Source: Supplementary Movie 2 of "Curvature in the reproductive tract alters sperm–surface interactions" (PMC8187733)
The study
The authors use droplet microfluidics to enclose individual bull sperm in water-based droplets surrounded by oil, with radii from about 30 to 140 µm. The soft, curved droplet edges stand in for the folded lining of the fallopian tube. They track how sperm swim at edges of different curvature.

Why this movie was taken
It is the example for a small droplet, 40 µm in radius; other movies show larger and smaller ones. Frozen-thawed bull semen was washed in HEPES-buffered salt solution and diluted so that droplets would hold single sperm; some droplets may hold none. The droplets are held still in a 62-µm-deep chamber, so they are flattened disks and swimming is mostly in the image plane. Bright-field, no fluorescent marker; contrast adjusted. Single panel, real time, clock printed from 0.00 to 9.80 s, 141 frames, about 0.07 s apart. Scale bar 50 µm.

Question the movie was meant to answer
How does a sperm move and orient relative to the droplet edge in a droplet of this size?

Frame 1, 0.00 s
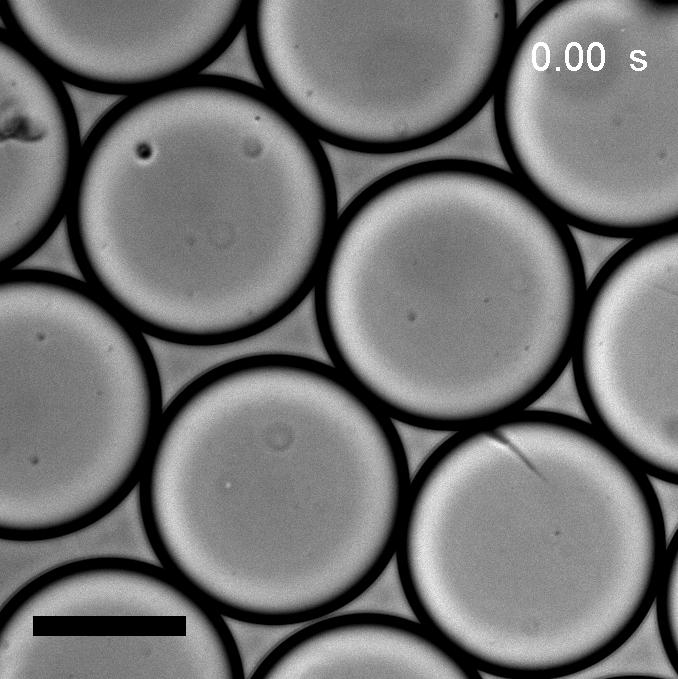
The system is a bull sperm sealed in a water droplet in oil, a self-propelled cell that meets a curved wall wherever it swims. A flat, paddle-shaped head carries the DNA. Behind it, the midpiece mitochondria and glycolysis along the tail supply ATP to dynein motors, which slide the axonemal microtubules and send bending waves toward the tail tip, pushing the cell head-first. In other work, sperm collect at surfaces and follow them, through hydrodynamic and steric forces (PMC4876399). A bull sperm is 50-80 µm long (PMC4667638), longer than this droplet's 40 µm radius, so the concave wall should curve across the cell's straight path within one body length. The experiment asks whether the sperm then glides along the edge or keeps its head turned into it.

One sperm is evident. Its thicker end, probably the head, lies against the interface, while a thinner tail runs obliquely inward, so the cell points into the wall, about 35° off the perpendicular, rather than along it. Only about 25 µm is visible; the rest is probably out of focus or hidden by the dark rim. The neighbouring droplets show no recognisable swimming sperm, mostly round particles. A single frame cannot yet show beating or travel.

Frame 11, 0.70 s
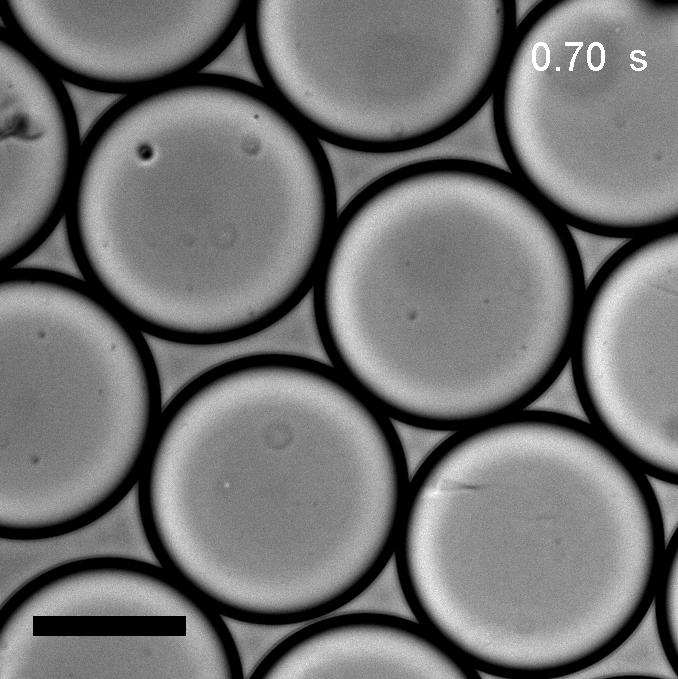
The sperm is actively swimming and stays captured at the droplet edge, but it creeps round with its head turned into the wall instead of gliding parallel to it. The head advances counterclockwise through about 45° of the circumference, roughly 29 µm in 0.7 s or some 40 µm/s. In another study, bull sperm averaged about 100 µm/s along their path in bulk fluid and about 60 µm/s when confined to a flat surface (PMC4667638), so probably part of the thrust presses this cell into the interface and only the tangential part carries it along.

The beat rocks the cell as it goes. Its front mostly leans 20-50° counterclockwise of the perpendicular, but at 0.49 s it tips about 30° clockwise while the head slips back some 3 µm, and at 0.56 s it lies almost along the wall. Short in-focus pieces of the distal tail appear near the droplet's middle, supporting the idea that much of the tail was out of focus. The beat is therefore probably three-dimensional, and the head's changing contrast suggests rolling. With 14 frames per second, the beat frequency cannot be read. At 0.28 s the tail behind the head curves with a radius near 10 µm, much tighter than the wall, so stiffness alone probably does not keep the cell from lying along the edge.

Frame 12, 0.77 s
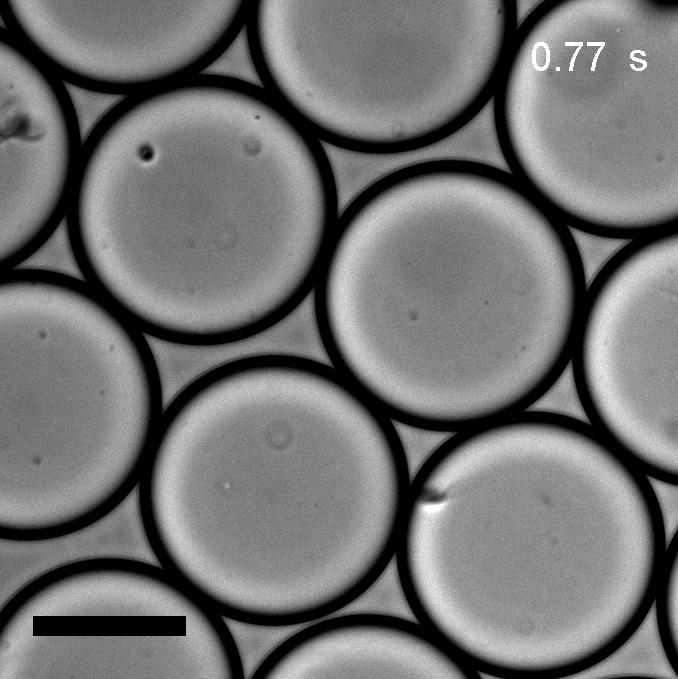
The sperm head probably rolls about its long axis while it stays pressed against the interface. A bull sperm head is a flat paddle, faint when seen face-on and strongly refracting when seen edge-on. Within 0.07 s this head goes from a weak bright spot to a sharp dark-and-bright pair, which supports the rolling suggested earlier, though a change in tilt or focus near the rim could contribute.

The head's axis is now clearer: it points into the wall, roughly 25° off the perpendicular and leaning toward the counterclockwise side. That lean would give the thrust a small component along the wall, which fits the slow creep. The head shifts only about 2-3 µm, consistent with the earlier speed but close to the measurement limit.

The midpiece has dropped out of view, and the short distal-tail segment has moved about 6 µm and turned, so the tail is still beating, probably partly out of the focal plane.

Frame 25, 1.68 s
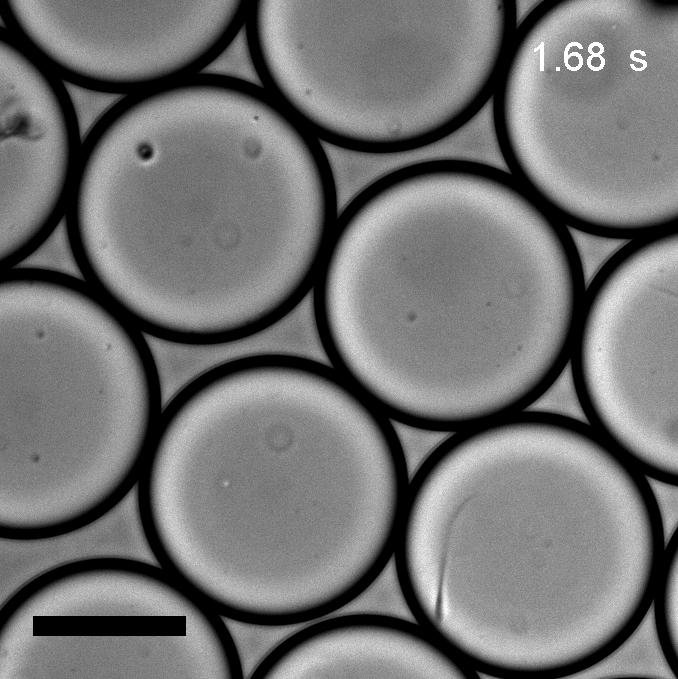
The sperm keeps travelling counterclockwise, driven by a beating tail that keeps the head turned into the interface. The head covers about 60° of the edge, some 39 µm in 0.91 s or roughly 43 µm/s, close to the earlier pace, without leaving the wall. It slips back twice on the way, by about 5 µm at 1.12 s and 3-4 µm at 1.33 s, and each time swings forward again, so these are probably beat strokes and not changes of course.

Almost the whole tail, about 45-50 µm, now comes into focus at times, confirming that it was hidden rather than short. It reaches back through the droplet interior with its far part curving in the same sense as the wall, so the cell lies more like a chord than hugging the edge. As the midpiece swings, the front usually leans 15-75° counterclockwise of the perpendicular, but at 1.12 s it tips some 30° clockwise, as at 0.49 s. The counterclockwise lean is therefore an average over beats. That average probably sets the direction of travel, while the inward-reaching tail keeps pushing the head outward.

At 1.40 s the head briefly becomes a compact spot and most of the tail fades, supporting rolling or an out-of-plane beat.

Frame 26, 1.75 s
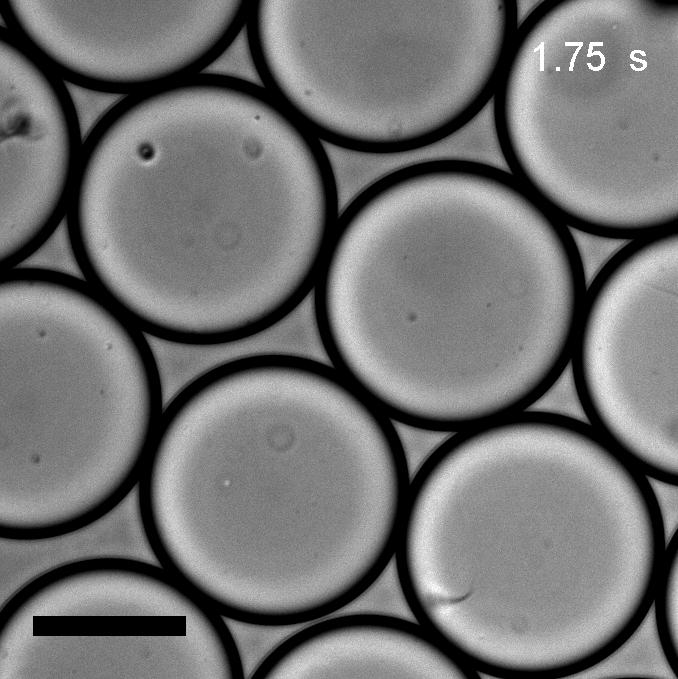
The sperm stays pinned at the interface while the beat swings the front of the cell through roughly 75-80° in a single 0.07-s step. The head and midpiece, which leaned about 50° counterclockwise with the tail trailing behind, now point into the wall from the other side of the perpendicular, leaning about 25° clockwise, as at 0.49 and 1.12 s.

The visible end at the rim sits a few micrometres back clockwise, but the head outline is blurred, so this is probably another sideways rocking of the head rather than a reversal of travel. About 15 µm of the cell is in focus, and its inner end hooks toward where the tail lay before, a sharp bend with a radius near 10 µm. The rest has vanished, consistent with beating out of the focal plane. Swimming bull sperm cross their average path about 18-19 times per second (PMC4667638), so this step could span about one beat, and the stroke itself is not resolved.

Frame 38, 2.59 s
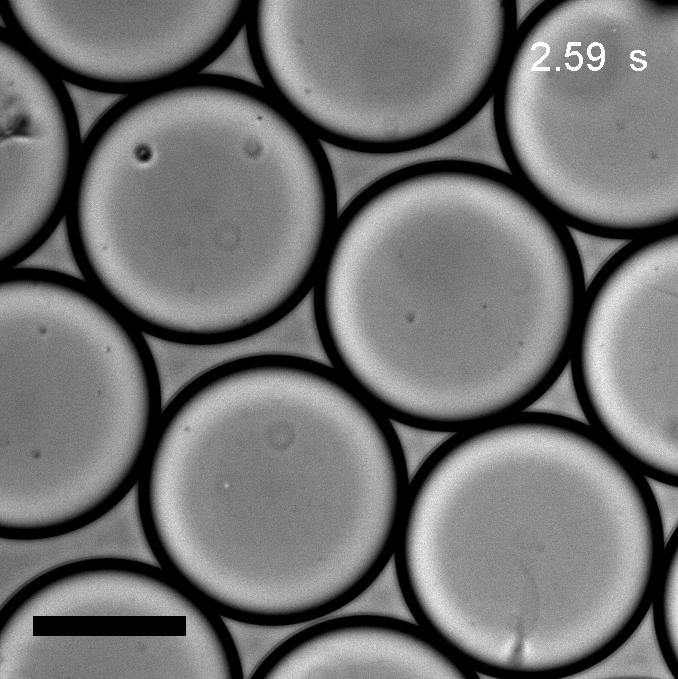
The sperm keeps creeping counterclockwise with its head pressed into the interface, so the backward shift at 1.75 s was a passing rock of the head, not a reversal. The head covers about 53-55° of the edge, some 35 µm in 0.84 s or roughly 41 µm/s, close to the earlier pace.

The beat keeps rocking the head along the wall as it goes. At 2.38 s the front tips some 17° clockwise and the head slips back about 2 µm. By 2.52 s the front leans about 40° counterclockwise and the head has swung well forward; now the cell points almost straight into the wall and the head has slipped back about 7 µm. Because the swings return, a single step says little about travel. Only the movement averaged over several beats shows how much of the thrust carries the cell round.

At about 2.03 s the head again becomes a compact dark spot, set slightly inside the rim, with a sharply hooked midpiece. The sperm probably tilts or rolls out of plane there, yet stays captured. The tail still reaches toward the droplet's centre, bending from side to side.

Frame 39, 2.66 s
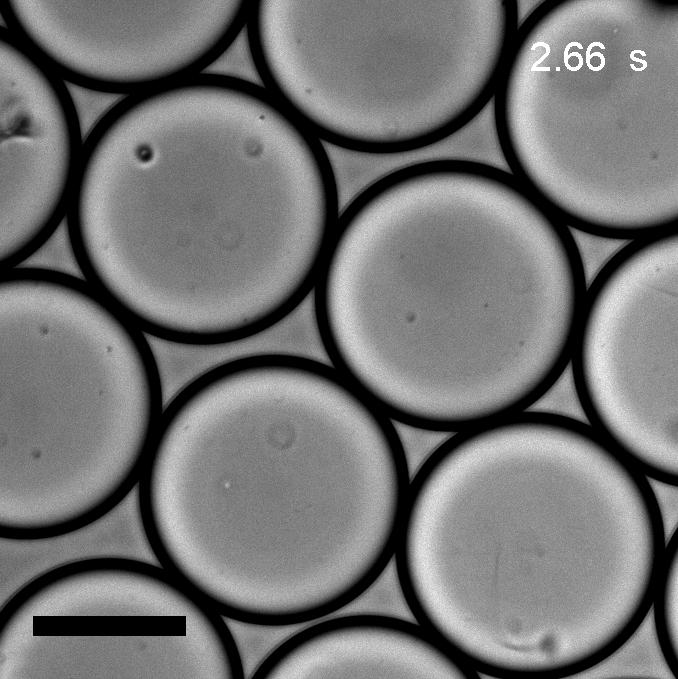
The sperm swings the front of its body from pointing straight into the wall to lying almost along it, within a single 0.07-s step. The head, again a compact dark spot, sits about 8-11 µm farther counterclockwise and a few micrometres inside the rim, close to where it was at 2.52 s before it slipped back. About 10-15 µm of midpiece trails behind it, curved in the same sense as the wall. Steady swimming at 41 µm/s would carry the head only about 3 µm, so most of this shift is probably the return stroke of the same rocking.

The compact head resembles the 2.03 s view and again suggests a roll or tilt out of plane. A distal tail segment still reaches inward, roughly at right angles to the midpiece and about 10 µm clockwise of where the tail lay. A strong bend, partly out of focus, probably joins them, so only the front of the cell follows the wall.

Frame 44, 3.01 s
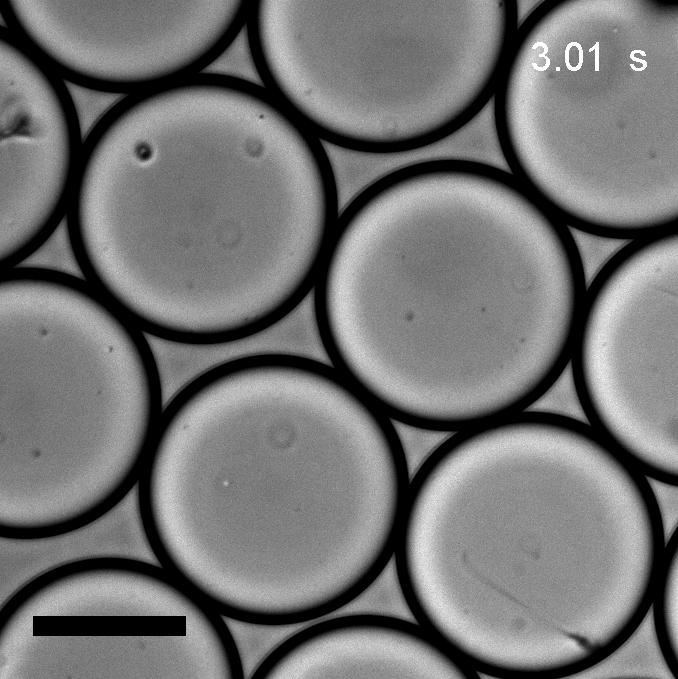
The sperm keeps working its way counterclockwise with its head held at the interface. The head gains about 20-25° of the circumference, some 13-16 µm in 0.35 s or roughly 40-45 µm/s, with only one small slip of about 2 µm at 2.94 s. It keeps the ground of 2.66 s, but much of that shift had only recovered the slip just before it, so it was part rocking and part travel.

The wall-parallel posture was brief: within 0.07 s the front of the cell again points into the edge. It then swings between nearly perpendicular and about 35° off, always leaning counterclockwise here, consistent with a beat around a tilted average.

Now nearly the whole cell, about 50 µm, is in focus as an almost straight line crossing the droplet like a chord, with a small hook near the visible tail end. A moment earlier the tail was arched, so this is one beat phase. Extended in this way, the cell follows a chord rather than the wall, so its thrust probably still has a large outward component that keeps the head pressed to the edge.

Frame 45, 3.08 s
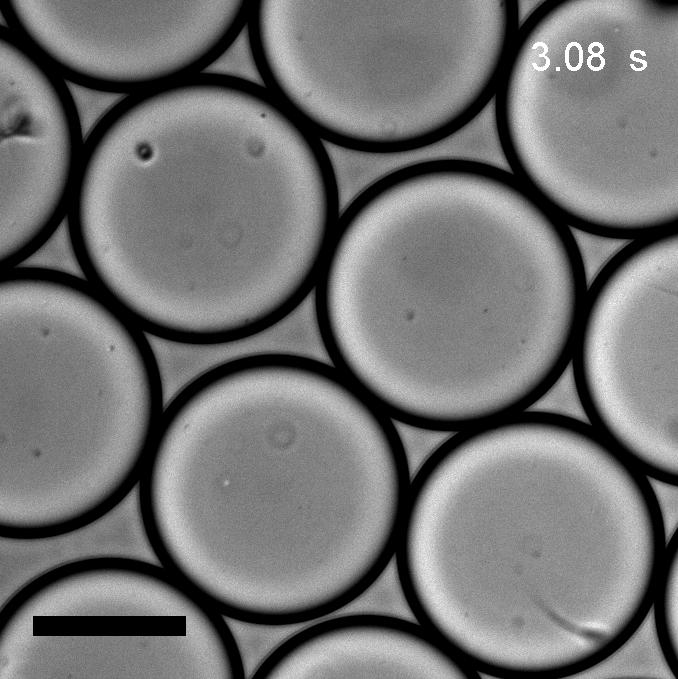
The sperm bends its front half into an arc that curves the same way as the wall, so the head turns further along the edge. In one 0.07-s step the lean changes from about 30° to roughly 40° counterclockwise of the perpendicular, while the proximal tail changes from nearly straight to bowed toward the wall. This is probably the next phase of the dynein-driven beat after the straight posture.

The head shifts about 3-5 µm counterclockwise, close to the 3 µm that the average pace predicts once its rocking is allowed for, so this step gives no evidence of a stronger push.

Only about 28 µm of the cell is now visible, and the distal tail has faded, consistent with beating out of the focal plane. The head and midpiece switch from mainly dark to bright beside dark, probably a roll or tilt. Even bent this way, the tail still reaches into the interior, so the cell does not hug the wall.

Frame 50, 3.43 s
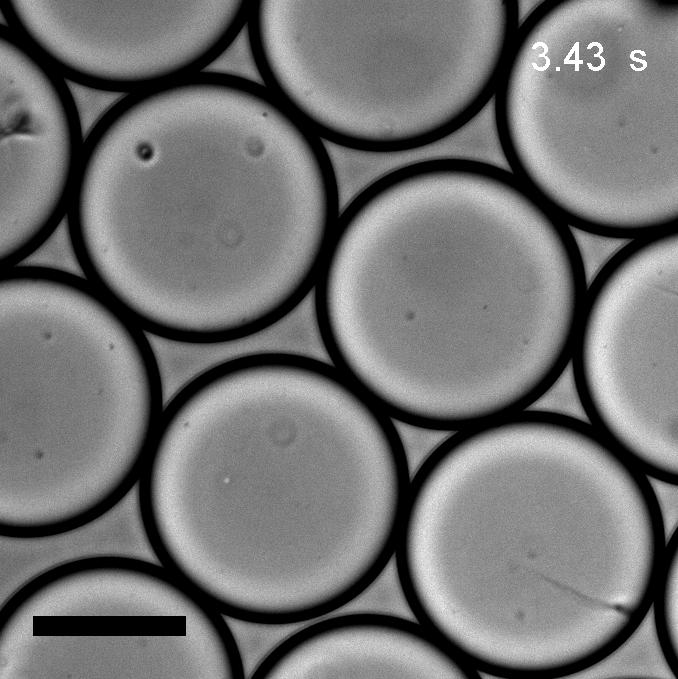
The sperm keeps moving counterclockwise at about its usual pace while its beat swings the front from leaning along the travel direction to pointing straight in. The head gains about 20° of the edge, some 13 µm in 0.35 s or roughly 37 µm/s. About half of this comes in one step at 3.29 s, when the front leans about 50° off the perpendicular and the head moves some 7 µm. It then moves only slightly as the front turns to the perpendicular at 3.36 s and the tail arches, and holds its place in the last step.

The head thus lies farther forward when the front swings counterclockwise and waits when it swings back. Tangential thrust could do this, but a proximal bend levering the head sideways along the wall would look the same. The stroke is undersampled, so these steps need not be true bursts and stalls.

The cell now points about 15-20° off the perpendicular, with some 30 µm visible and almost straight. The rest is probably out of focus.

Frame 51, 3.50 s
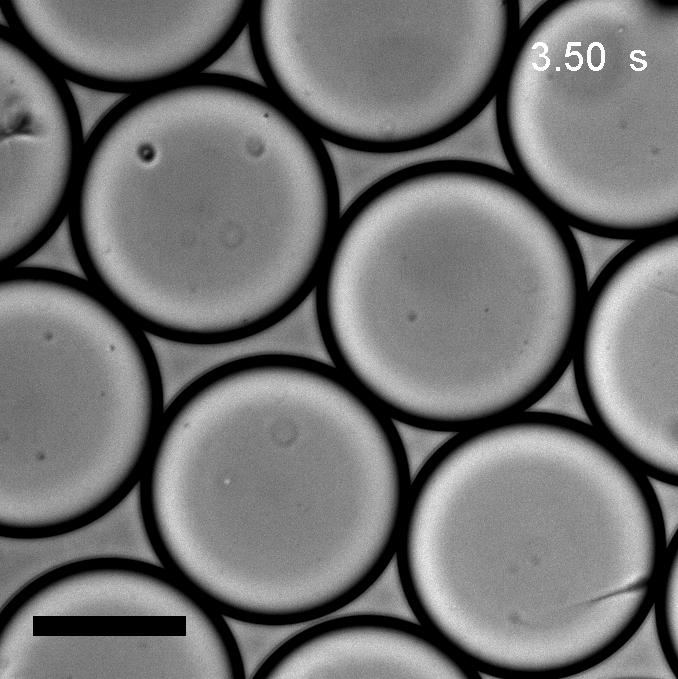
The sperm pivots its front toward the direction of travel and the head swings along the interface with it. In one 0.07-s step the head moves about 13-14° counterclockwise, some 9 µm, roughly three times what the average pace predicts. Its lean goes from about 15-20° to about 40° off the perpendicular, so the swing of the front and the shift of the head again go together, as at 3.29 s. Tangential thrust could explain this, but so could the proximal tail levering the head sideways as it bends. Whether the head holds this position will show how much of the shift is rocking.

The head is now a smooth streak partly lost in the dark rim, so it stays pressed outward. About 20 µm of the cell is clear, and a very faint arc deeper inside is probably the distal tail. If so, the tail has swung toward the wall behind the head and lies mostly out of focus.

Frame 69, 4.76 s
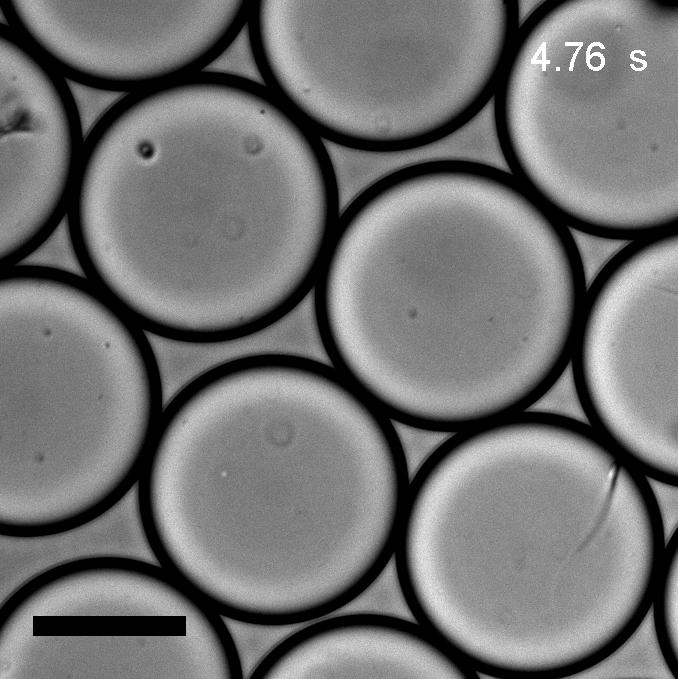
The sperm continues counterclockwise along the interface without releasing, but it gives back most of the shift seen at 3.50 s. In the next step its front tips about 30° clockwise and the head slips back 6-7 µm, so that shift was mainly rocking by the beat. Over the whole interval the head covers about 60° more of the edge, some 39 µm in 1.26 s or 31 µm/s, slower than the earlier 40 µm/s or so. It has completed a little over four fifths of a circuit.

The front usually leans 8-40° counterclockwise of the perpendicular. It turns nearly along the wall at 3.64 and 3.85 s, with a compact head and hooked midpiece, and tips 15-35° clockwise at 3.57, 4.20 and 4.41 s. Forward and backward swings of the head follow these changes of lean, and at 4.41 s the head slips back about 5 µm. The average tilt therefore probably matters more for travel than any one stroke.

The tail alternates between arched, straight and now gently S-shaped, consistent with a travelling dynein-driven wave. Head contrast changes repeatedly, as expected if rolling continues. The rim stays smooth, probably because interfacial tension far exceeds the sperm's push.

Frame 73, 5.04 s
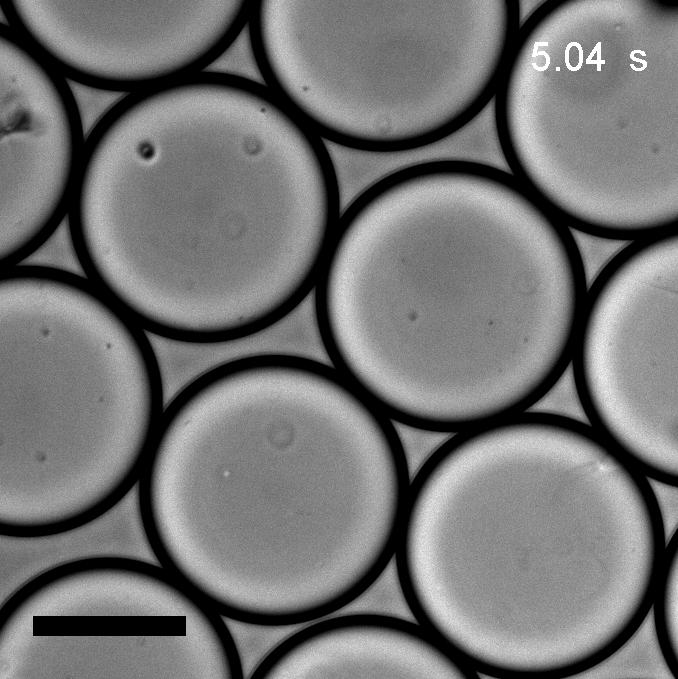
The sperm keeps moving slowly round the edge, and the beat rocks its head back and forth along the interface. Over 0.28 s the head advances about 7-8° counterclockwise, some 5 µm, but it ends on a backward swing, so the pace averaged over the neighbouring beats, about 30 µm/s, is a better measure than this interval alone.

The front first turns from about 35° counterclockwise to nearer the perpendicular while the head shifts little. At 4.97 s it leans about 40° counterclockwise and the head swings some 6-7 µm forward, the tail bowed behind it. One step later the head is about 3-5 µm back, and the faint midpiece now trails on the counterclockwise side, so the front leans roughly 35-45° clockwise, as at 1.75 and 3.57 s.

Because much of this forward swing was undone, a sideways swing of the head by the tail's bending explains it better than thrust along the wall. Most of the tail has faded, probably beating out of focus, and the head stays captured.

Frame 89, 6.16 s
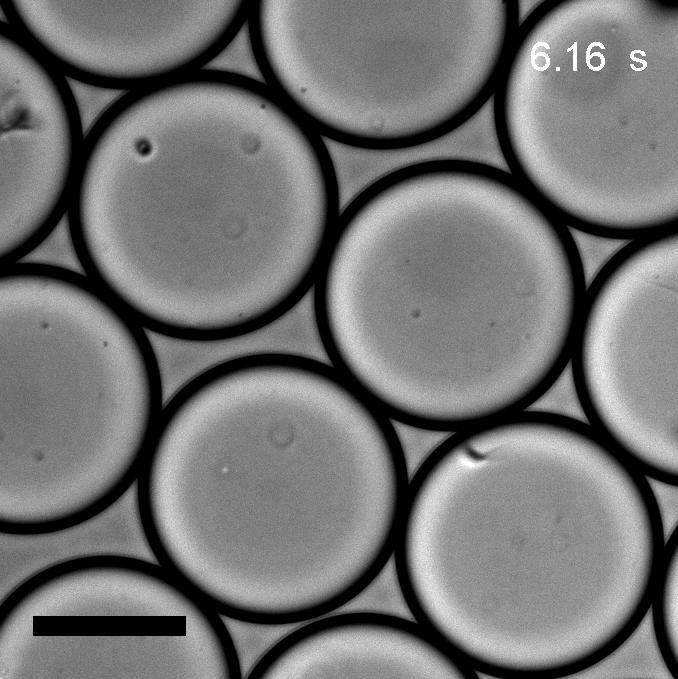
The sperm keeps its counterclockwise course, so the clockwise-leaning posture at 5.04 s was only a passing beat phase. The head advances about 72-74°, roughly 47 µm in 1.12 s or some 42 µm/s. Since the interval starts on a backward swing, the sustained pace is probably nearer 39 µm/s. The only clear slip, about 4 µm at 5.25 s, is recovered in the next steps. The cell has now made roughly one full circuit without leaving the wall.

The front leans mostly about 10-45° counterclockwise of the perpendicular, and lies nearly along the edge at 5.32 and 5.95 s. The head moves no faster than usual in the step to 5.95 s and advances most in the next one, as the front swings back toward the wall, so momentary lean does not set the speed. A sustained average tilt probably sets the direction and pace.

Around 5.4-5.6 s much of the tail is visible, reaching inward first nearly straight, then bowed, so the beat continues. Now the head is compact and strongly contrasted a few micrometres inside the rim, with a sharply hooked midpiece, as at 2.03 s, again suggesting a roll or tilt without escape.

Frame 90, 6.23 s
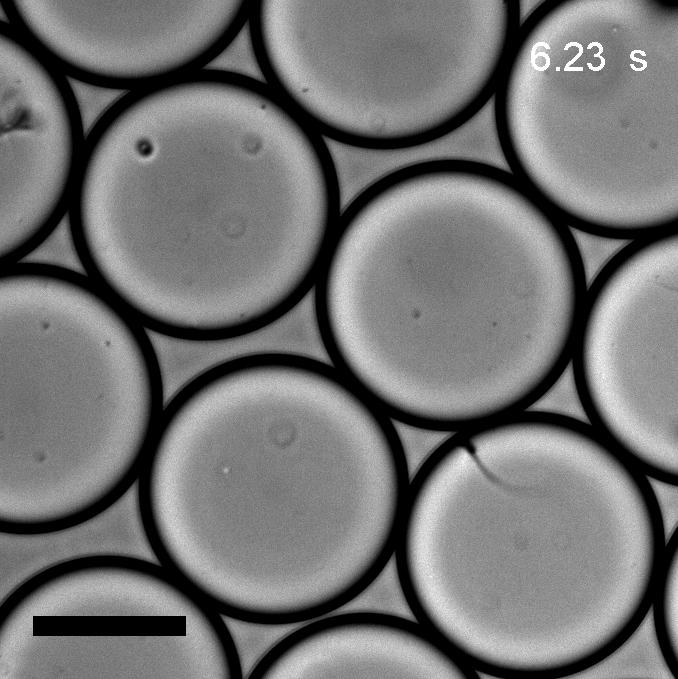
The sperm drives its head back out against the interface without advancing along it. In this 0.07-s step the compact head moves about 3 µm outward, from just inside the rim into its dark edge, while its position around the circumference changes by less than can be measured. As at 2.03 and 2.66 s, the inset, compact posture was therefore brief and not the start of an escape.

The front swings from about 30° counterclockwise of the perpendicular to pointing almost straight into the wall. A stall in this posture fits thrust directed mostly outward, though one step is weak evidence.

About 28-30 µm of the cell is now in focus. The tail curves toward the trailing, clockwise side, bending opposite to the wall. The earlier tight hook behind the head bent the same way, so the bend may have travelled tailward, as a dynein-driven wave would; at this frame rate, it could equally belong to another beat. The farther tail fades, probably out of focus.

